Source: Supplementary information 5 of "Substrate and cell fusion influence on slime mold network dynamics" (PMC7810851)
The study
The authors place two pieces of the slime mold Physarum polycephalum (Australian strain, a giant single cell with a network of veins) in one dish of neutral, nutritive (glucose) or adverse (salt) agar. They photograph the dish and use automated image analysis to measure the area covered and the vein network.

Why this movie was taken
It is one of three example videos of the segmentation, one per substrate. The label "Control" means the neutral substrate, plain 1% agar. Two circular slime molds, initially 13 mm across, start on opposite sides of a 90 mm petri dish; everything outside the dish is masked. The photograph is overlaid with the analysis: green marks regions classed as pseudopods (thick areas left after erosion and dilation with a 1 mm radius element; the starting discs are also green), and red lines are the topological skeleton. Dark, 25 °C; photographs every minute, frames here about 20 min apart by the printed clock (0.0167 to 35.7 h). No scale bar.

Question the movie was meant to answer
How do the area, shape and network of the two slime molds change over time on plain agar, and what happens between them?

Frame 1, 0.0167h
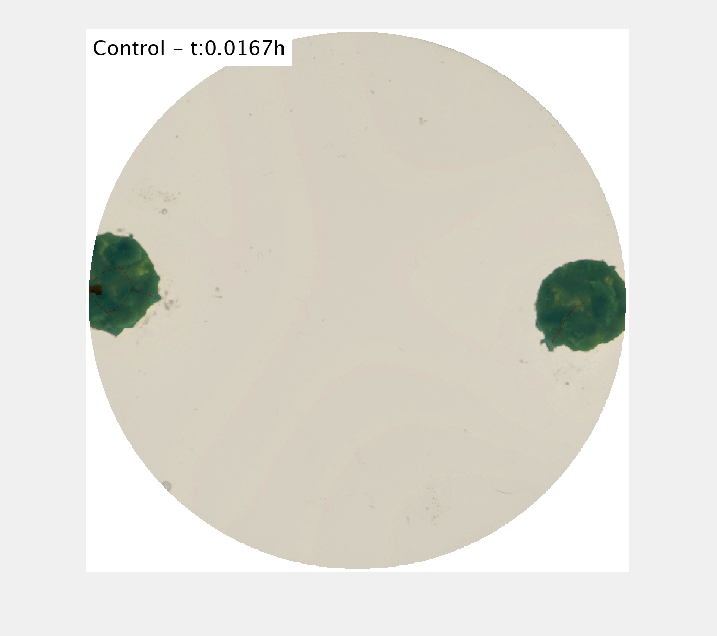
Each disc is a piece of one giant cell, a Physarum plasmodium in which huge numbers of nuclei share a continuous cytoplasm. In this species, a gel-like outer layer rich in actin and myosin contracts rhythmically, with a period of a minute or two, and drives the fluid interior back and forth. Where the cortex softens, pressure pushes out fan-shaped pseudopods; behind them, the busiest flow channels become contractile veins, while little-used ones are resorbed. A cut piece can seal its membrane and live as a complete individual. Plain agar offers water but no food, so any spread draws on reserves and amounts to exploration. The experiment asks how two such cells spend that biomass on area and network, and whether they ignore, avoid or fuse with each other; plasmodia of the same strain are generally able to fuse.

Both cells are still in their starting state, compact, thick and roughly round at opposite dish margins, with bare agar between them. Neither shows a clear pseudopod or an external vein; the small irregularities at their rims are probably from cutting. The pseudopod label here reports only thickness, and the skeleton lines inside trace the disc's shape rather than real veins.

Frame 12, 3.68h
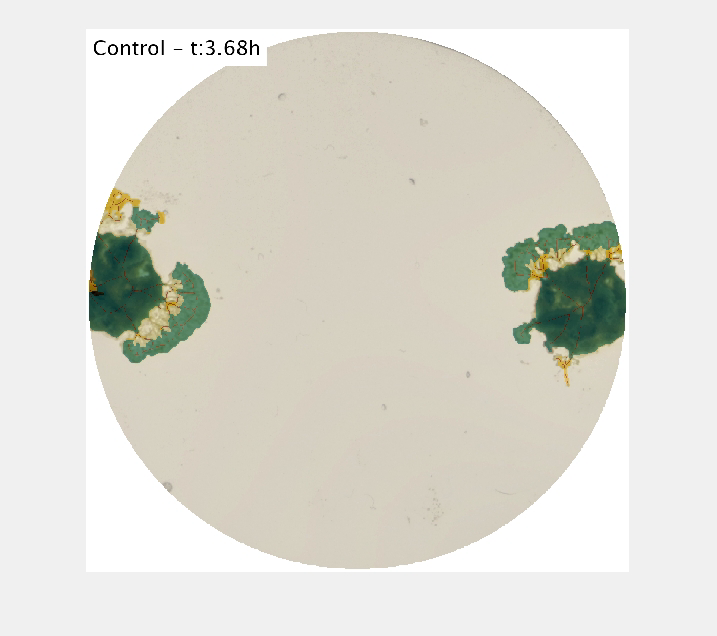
After about two hours of little spread, both cells break out and begin exploring almost together. The shared delay probably reflects recovery from cutting: resealing membrane and re-coordinating contractions until pressure can push through weak points in the cortex. Small buds appear at several places on each rim near 2 h. Within about 1.5 h, the strongest have become fans several millimetres out, and neighbouring fans have joined into broad arcs, a merger possible because they belong to the same cell.

Behind each arc, the sheet is already opening into strands separated by gaps, consistent with flow concentrating into feeder channels that become veins. The buds are unequal: a small bud on the right-hand cell's far flank, opposite its main arc, has barely grown since 2.35 h, probably because larger fans draw most of the flow. The thin straight line running from that bud to a speck on the agar is a link drawn by the analysis, not a sprout. The discs remain thick, so most biomass has yet to move.

The left cell's main fan enters open agar, while the right cell's spreads mostly along one flank, giving no clear sign of mutual attraction.

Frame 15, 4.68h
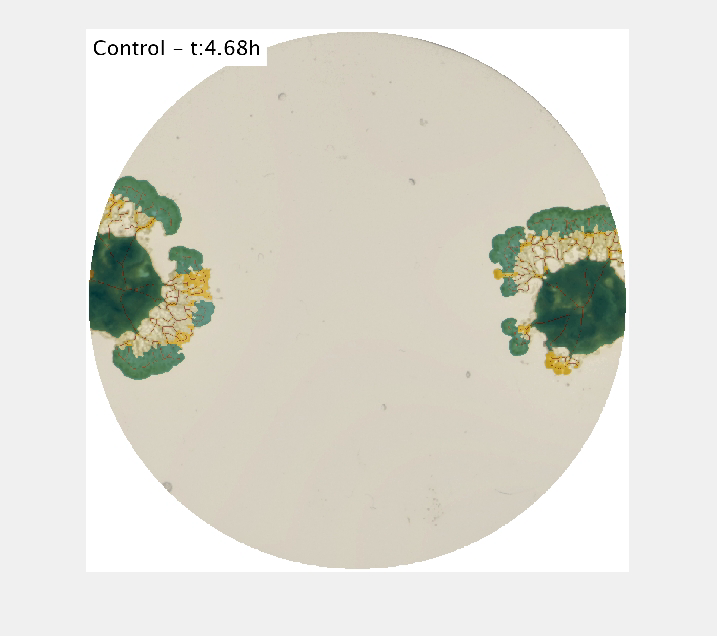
Each cell is now redistributing its flow among its own fronts, so some fans advance while others stall. The left cell's broad arc keeps its shape until 4.35 h, then its middle, which has hardly advanced, opens into strands. This leaves separate lobes, with the largest pushing along the dish margin by 2-3 mm in the hour. The pseudopod label exaggerates the break because it drops regions too narrow to pass its threshold, but the widening gaps in the sheet are real. Meanwhile the same cell's weaker second fan, on the opposite flank of the disc, thickens and advances by a similar distance, and its two lobes merge by 4.68 h, perhaps fed by cytoplasm diverted from the stalled middle.

The right cell's large arc advances about 3 mm, with a longer mesh of strands behind it. Its small bud on the far flank is not suppressed for good: from 4.35 h it broadens into a lobe. A second small lobe, low on the facing side, divides in two. The cells remain far apart, with no sign of approach.

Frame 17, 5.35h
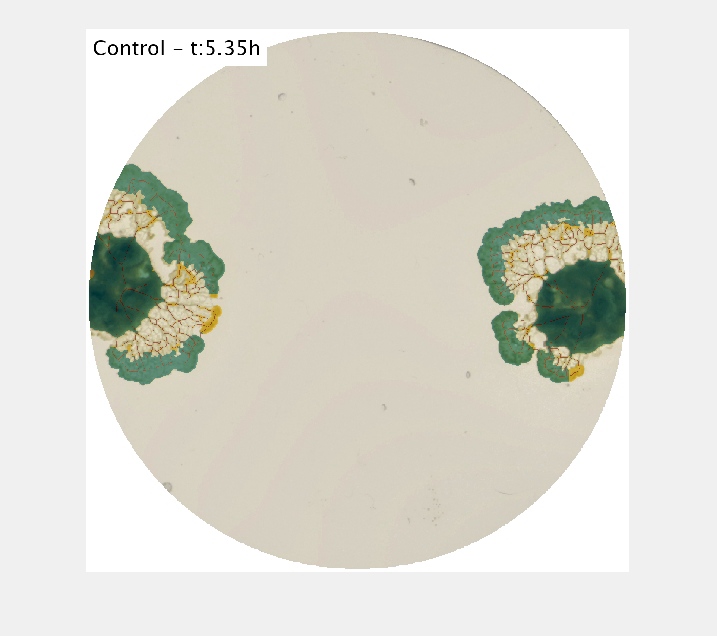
Both cells are now joining separate fans into continuous fronts. In the right cell, the large arc has absorbed the smaller lobes on the side facing open agar by 5.02 h, then moves out as one rim by up to 2 mm. The paired lobes low on its facing side coalesce into a vigorous fan, and the formerly weak bud on the disc's far flank thickens into another. The gap between the arc and the fan below it has nearly closed.

The left cell shows that its stalled middle was not abandoned. Part stays thin at 5.02 h, then refills and advances up to 2-3 mm, meeting the second fan, while the former leading lobe along the margin slows to under 1 mm. Probably the shared cytoplasm was rerouted through the mesh, which has lengthened behind the fronts.

The gap between cells shrinks by about 4 mm, but both are expanding on several sides, so this need not mean attraction.

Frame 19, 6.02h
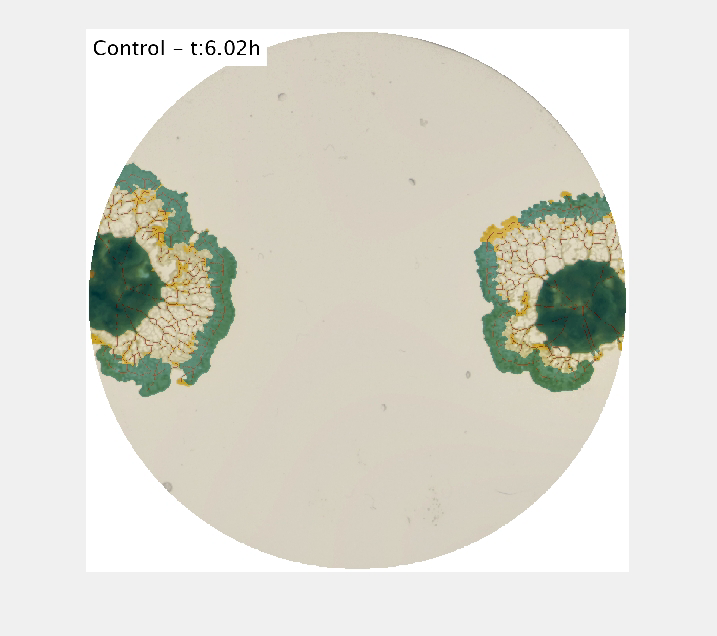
Both cells are shifting their advance from older fronts to younger ones, as before, but the contrast is now sharper. In the left cell, the refilled middle becomes a continuous thick rim by 5.68 h and has moved about 2 mm further into open agar by 6.02 h. The second fan, which had been gaining along its own dish margin, now hardly moves, and its edge becomes thin and ragged. The right cell's large arc also stalls, fraying at its corner, while its lower facing fan joins the arc and the far-flank fan, and these advance 1-2 mm. The advancing rims are smooth and rounded, as expected of a cortex inflated by internal pressure; ragged rims probably receive less inflow and are draining into the network.

Joining is not permanent: the left cell's front on its other flank, the former leading lobe that had slowed, is whole at 5.68 h, then splits at a notch as a lobe pushes out beside it by about 2 mm.

The gap between the cells narrows by about 2 mm, mostly through the left cell's advance, so attraction is not evident.

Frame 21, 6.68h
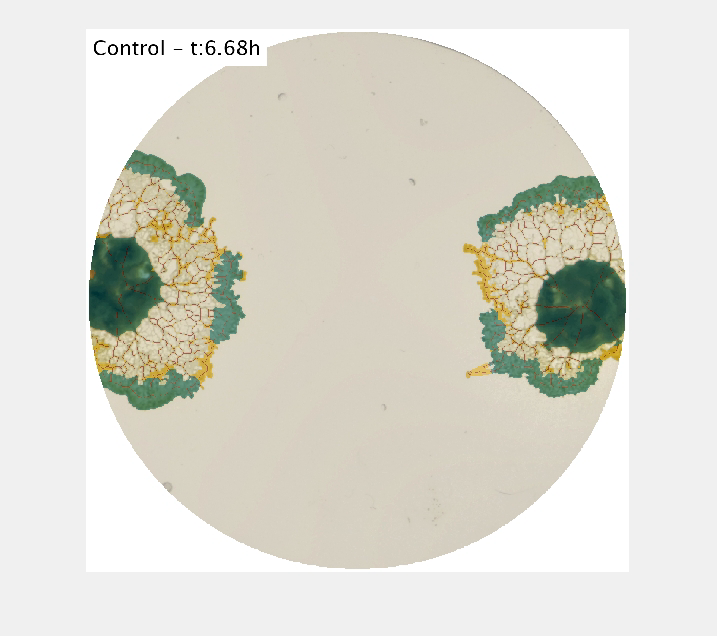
Both cells now send cytoplasm back to fronts that looked exhausted, so stalling at a rim is a pause rather than the end of that front, as my last note's "draining" suggested. At 6.35 h, the left cell's second fan and the right cell's large arc are still thin and broken into pieces. By 6.68 h both have refilled into smooth, rounded rims, 2-3 mm further out than at 6.02 h. Meanwhile the fronts facing the other cell weaken. The left cell's middle turns ragged after about 1.5 mm of advance, and part of the right cell's facing rim opens into strands and gains only about 0.5 mm. Probably these fronts compete for limited inflow; weak mutual avoidance cannot be excluded.

The left cell's notch closes by 6.35 h. The gap between cells narrows by about 3 mm, largely through thin outgrowths, so it is not clear attraction. The straight line from the right cell's lower facing rim to a ring-shaped mark on the agar is a link drawn by the analysis, not a sprout.

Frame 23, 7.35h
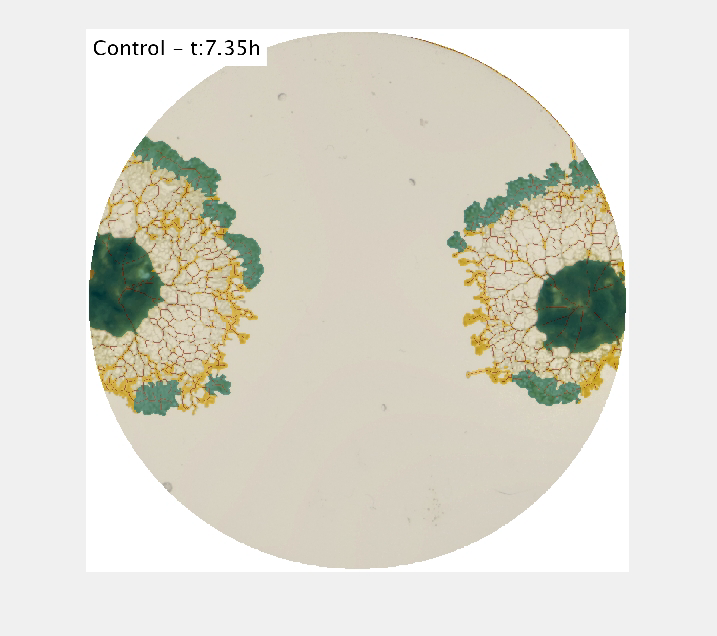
Both cells are breaking their broad fronts into smaller lobes and branching fingers, probably because a lengthening rim needs more inflow than the shared cytoplasm can supply. Some strands keep feeding swollen tips while the sheet between them drains. The left cell's facing front splits: its upper part rounds up by 7.02 h and leads by about 3 mm, while the rest loses its thick rim but pushes out fingers of about 2 mm. A new lobe fills the gap between that leader and the fan along the margin, and the opposite flank thins from 7.02 h.

The right cell's facing flank becomes a row of bulb-tipped fingers that still gain about 2 mm, so a thin, ragged rim is not necessarily stalled, as earlier notes implied. Its large arc advances about 2 mm and becomes deeply lobed.

The gap closes by about 5 mm through outgrowth from both cells, which weakens the hint of avoidance. The new line along the dish edge is probably mislabelled edge shadow, not plasmodium.

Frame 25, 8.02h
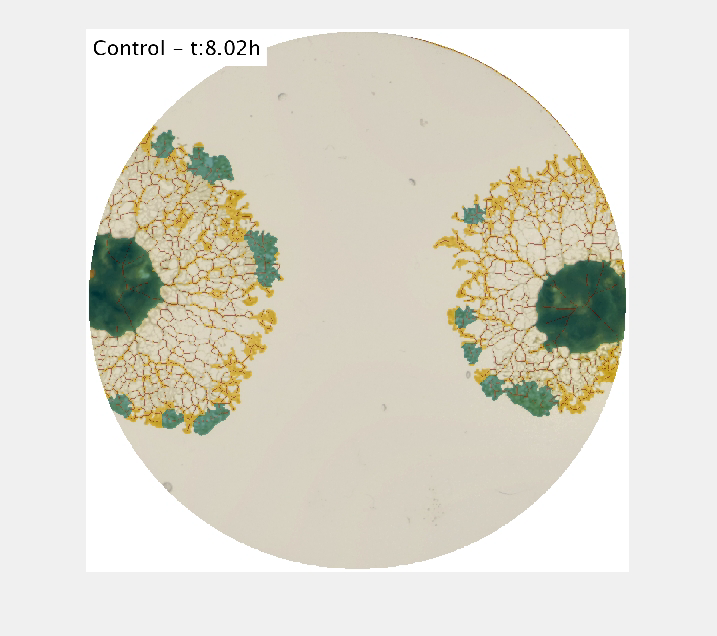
Both cells are still gaining ground while their thick advancing fronts shrink, so the same cytoplasm is probably being spread over a longer, thinner edge and network. The right cell's large arc shows this best: most of its thick rim has broken into fine branched lobes by 7.68 h and the rest by 8.02 h, yet it still moves outward 1-3 mm. The drop in pseudopod label therefore means lobes too narrow for its threshold, not a halt.

Flow remains unevenly shared. On the right cell's facing flank, some slender fingers swell into thick lobes while their neighbours stay thin. The left cell's fingers advance 3-4 mm, and its lower facing corner fills out with a scalloped rim by 7.68 h, part of which then thickens. Long radial strands behind these tips are probably developing feeder veins.

The gap closes by about 5 mm, again from both sides and without contact, so avoidance looks less likely, but attraction is not shown.

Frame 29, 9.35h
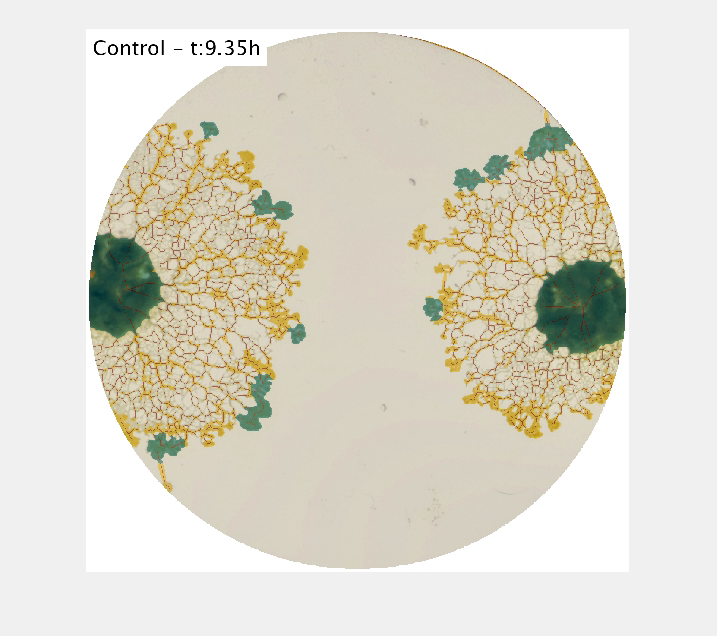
Both cells advance in a pulse, slow, then surge again, suggesting that each spreads in spurts as cytoplasm is gathered and released. Each facing front gains 1-2 mm by 8.35 h, only about 1 mm in the next 40 min, then roughly another 2 mm by 9.35 h. During the lull, most of the left cell's rim thins into ragged strands. The surge then brings swollen lobes, most of them in new places, and the right cell's long-thinned large arc inflates again at the dish margin. The match is loose: the right cell's large arc already gains 1-2 mm from 8.68 to 9.02 h, while the left cell is still almost stationary. The cells are not in contact, so the partly similar timing probably reflects a shared starting state or chance, not signalling.

Radial strands now converge clearly on both discs, consistent with feeder veins carrying the inflow, yet the discs barely shrink. The gap narrows by 8-9 mm to about 17 mm, but the right cell's outer flanks gain a similar 3-5 mm, which fits general exploration better than attraction. The thin straight threads reaching the dish edge and an agar mark are probably analysis links, not sprouts.

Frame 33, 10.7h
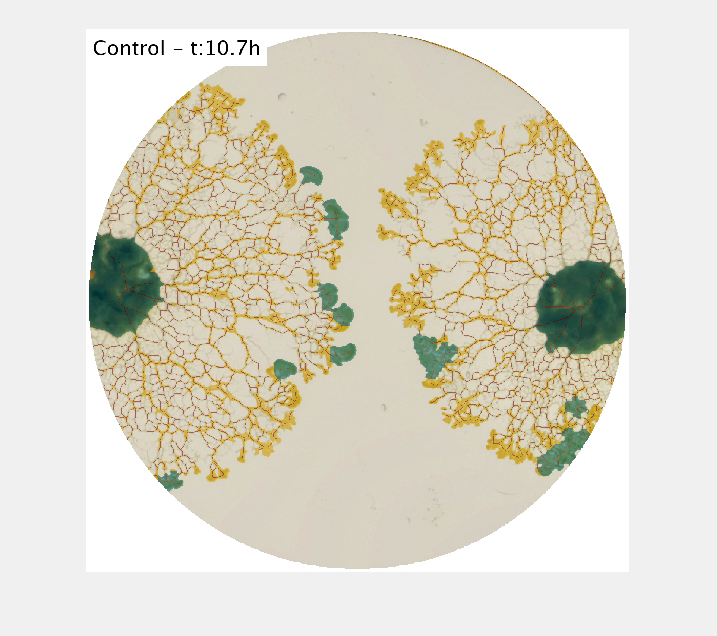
Both cells are converging quickly, but their surges are now out of step, which weakens my earlier reading of shared timing. The right cell's facing tips speed up and gain about 2 mm from 10 to 10.3 h, then slow, with the leading tip nearly stopping and most others gaining about 1 mm. The left cell's facing rim thins completely into strands by 10.3 h, then inflates rounded lobes and gains 3-4 mm by 10.7 h. As the right cell's facing tips slow, its lower flank swells along the dish margin and gains about 2 mm, probably because some inflow has switched there; the switch is partial, since one thick lobe also swells low on the facing rim.

The gap falls from about 17 to 5 mm without contact. Several outer flanks also advance 5-7 mm, so general exploration still explains most of the approach. The right cell's late slowing could be a pause or a response to its neighbour.

Behind the fronts, the mesh coarsens: fewer, longer channels feed the tips, and faint threads remain in widening gaps, probably drained veins or slime. This fits pruning that frees cytoplasm for the fronts.

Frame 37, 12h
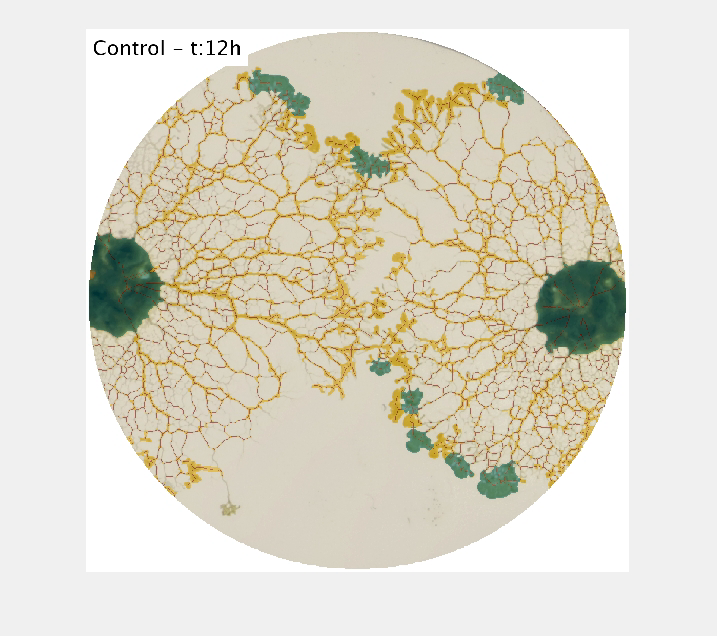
The two cells now meet, with the left cell doing most of the late crossing. Its facing lobes thicken and advance until 11.7 h, while some of the right cell's facing fingers thin or withdraw by 11.3 h, one leaving a pale thread. The right cell then buds again, so its slowing was only a pause. High in the gap, a finger of the right cell touches a left lobe from about 11.3 h. By 12 h they also meet lower down, with bare agar between. The touching finger does not withdraw: by 11.7-12 h the strand behind it is stout and unbroken up to the left cell's lobe. That would fit flow already passing through the junction, but contact alone could look the same at this stage, so fusion is likely rather than shown.

The left cell pays for this elsewhere. Part of its lower outer flank drains, and between 11.3 and 12 h locally retreats about 5 mm, while one tip there still creeps outward on a strand thinned almost to nothing. Probably its cytoplasm has gone to other fronts. By 12 h its middle contact rim has thinned too, while swollen lobes lie mostly along both cells' fronts toward free agar, gaining up to about 6 mm after 11.3 h. Probably unexplored ground now takes the inflow, though ordinary front alternation could explain it.

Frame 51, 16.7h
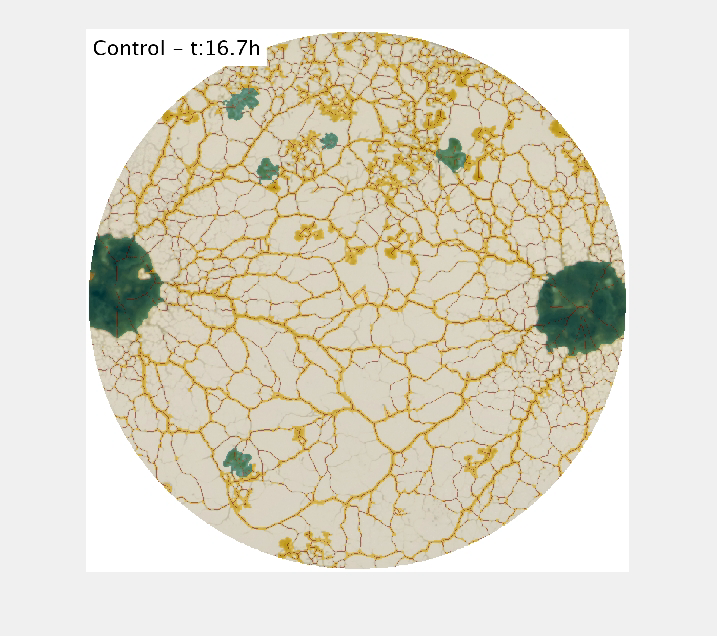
The two cells have very probably fused and now behave as one network. At the upper contact, stout strands from both sides run into each other by 12.3-12.7 h, and mesh fills the rest of the zone by 12.7 h. By 13.3 h, a fan bursts into the remaining gap from a junction joined to strands on both sides, and from about 14 h unbroken veins link disc to disc, thickening by 16.7 h while thinner neighbours fade. Mere contact would not explain this; shared flow that reinforces busy channels would, though the flow itself is not visible.

The thin strand at the left cell's lower flank refills by 12.3 h and its tip swells into lobes, so that draining was a pause; the bare stretch beside it is covered later, mainly by the new fan. Free agar is gone by about 16 h, the last of it near the lower margin. Lobes then swell inside the network, and fine mesh fills in near the upper margin. With no fresh ground left, cytoplasm probably re-explores agar already coated with slime, which this species usually avoids. In the lower half, pruning is fast from 16 to 16.7 h.

The discs keep their size. A small gap in the label appears in the left one by 15.3 h, but it only uncovers a pale patch already present for many hours, so it is not a sign of emptying.

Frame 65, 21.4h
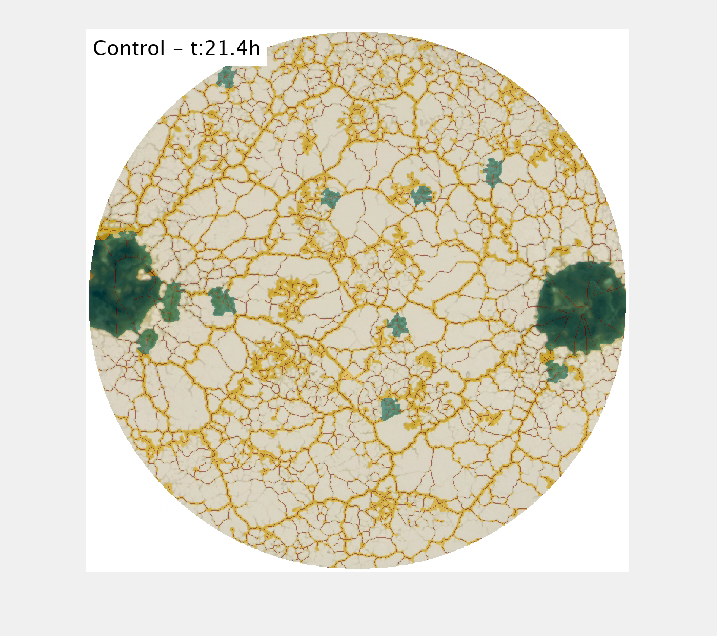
The fused plasmodium keeps re-exploring ground it already occupies, building and dismantling fine mesh in successive patches while its trunk veins mostly persist. The upper mesh is largely pruned by 18.4 h. Meanwhile lobes in the lower left work inward, leaving fine mesh behind them that spreads until about 19.7 h, then coarsens. New lobes return near the upper margin by 19 h and reach the center and the left disc's surroundings by 20.7 h. Probably each patch drains as shared cytoplasm is drawn to the next. Slime avoidance seems not to stop this; in other work it depends on context and can be overridden, for example by strong food cues (PMC10770251), and here the lack of clean agar may have a similar effect.

By 21.4 h, swollen lobes sit right against both discs, and those on the left refill an area that held only pale remnants and thin strands. The discs still barely shrink. Continuous disc-to-disc veins further support fusion.

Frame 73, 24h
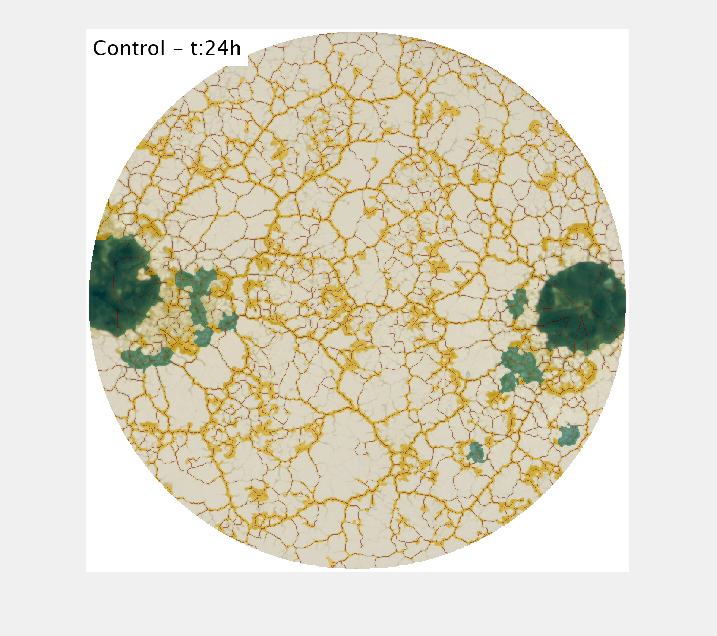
The fused plasmodium now concentrates its strongest re-exploration beside the two old discs while fronts in mid-dish dwindle, which fits limited cytoplasm being shifted between regions. Against the left disc, separate lobes swell and merge into one fan by 22.4 h, which peaks near 22.7 h and reaches the neighbouring lobe. From 23 h its interior thins to a pale sheet and fine mesh, and by 24 h swollen lobes form an arc along its outer side, with another below the disc. This is the same inflate, spread and drain cycle as the first fans, now over agar already crossed.

The right cell's former disc repeats it on a smaller scale: its lobe swells, then shifts about 6 mm inward, leaving fine mesh behind. Meanwhile the clumped mid-dish lobes disperse into strands, and the lower center is pruned into a large opening with pale remnants, bordered by persistent trunk veins.

Neither disc clearly shrinks, so the fans may draw on the drained network, though a small contribution from the thick discs would be hard to see.

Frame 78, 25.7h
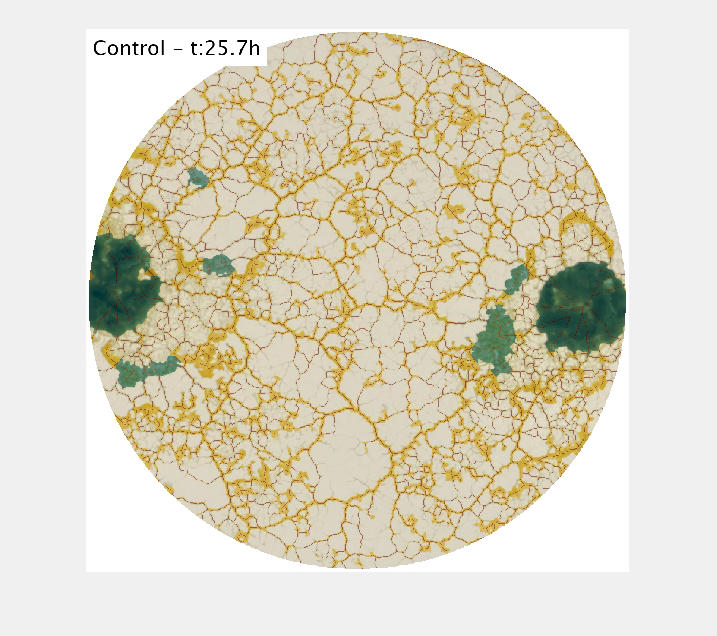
The fused plasmodium now inflates its largest fan beside the right cell's old disc while the left cell's drains, the same redistribution as before with the emphasis switched between sides. On the right, the earlier lobe breaks into small pieces and a strand mesh by 24.7 h. New lobes then swell along the disc's inner side from 25 h and join by 25.7 h into one fan about 11 mm long, while a rim above the disc moves outward about 2 mm. On the left, the arc spreads about 3 mm away from the disc until 25 h, then mostly thins, leaving fine mesh over a pale sheet; the lobe below the disc stays thick and moves about 2 mm outward.

Mid-dish clumps keep dispersing and the mesh coarsens, but short branched outgrowths multiply in the lower left and lower right, so re-exploration is not confined to the discs. Trunk veins persist and neither disc shrinks. The right fan probably draws on nearby drained mesh; the frames do not show whether cytoplasm crossed from the left.

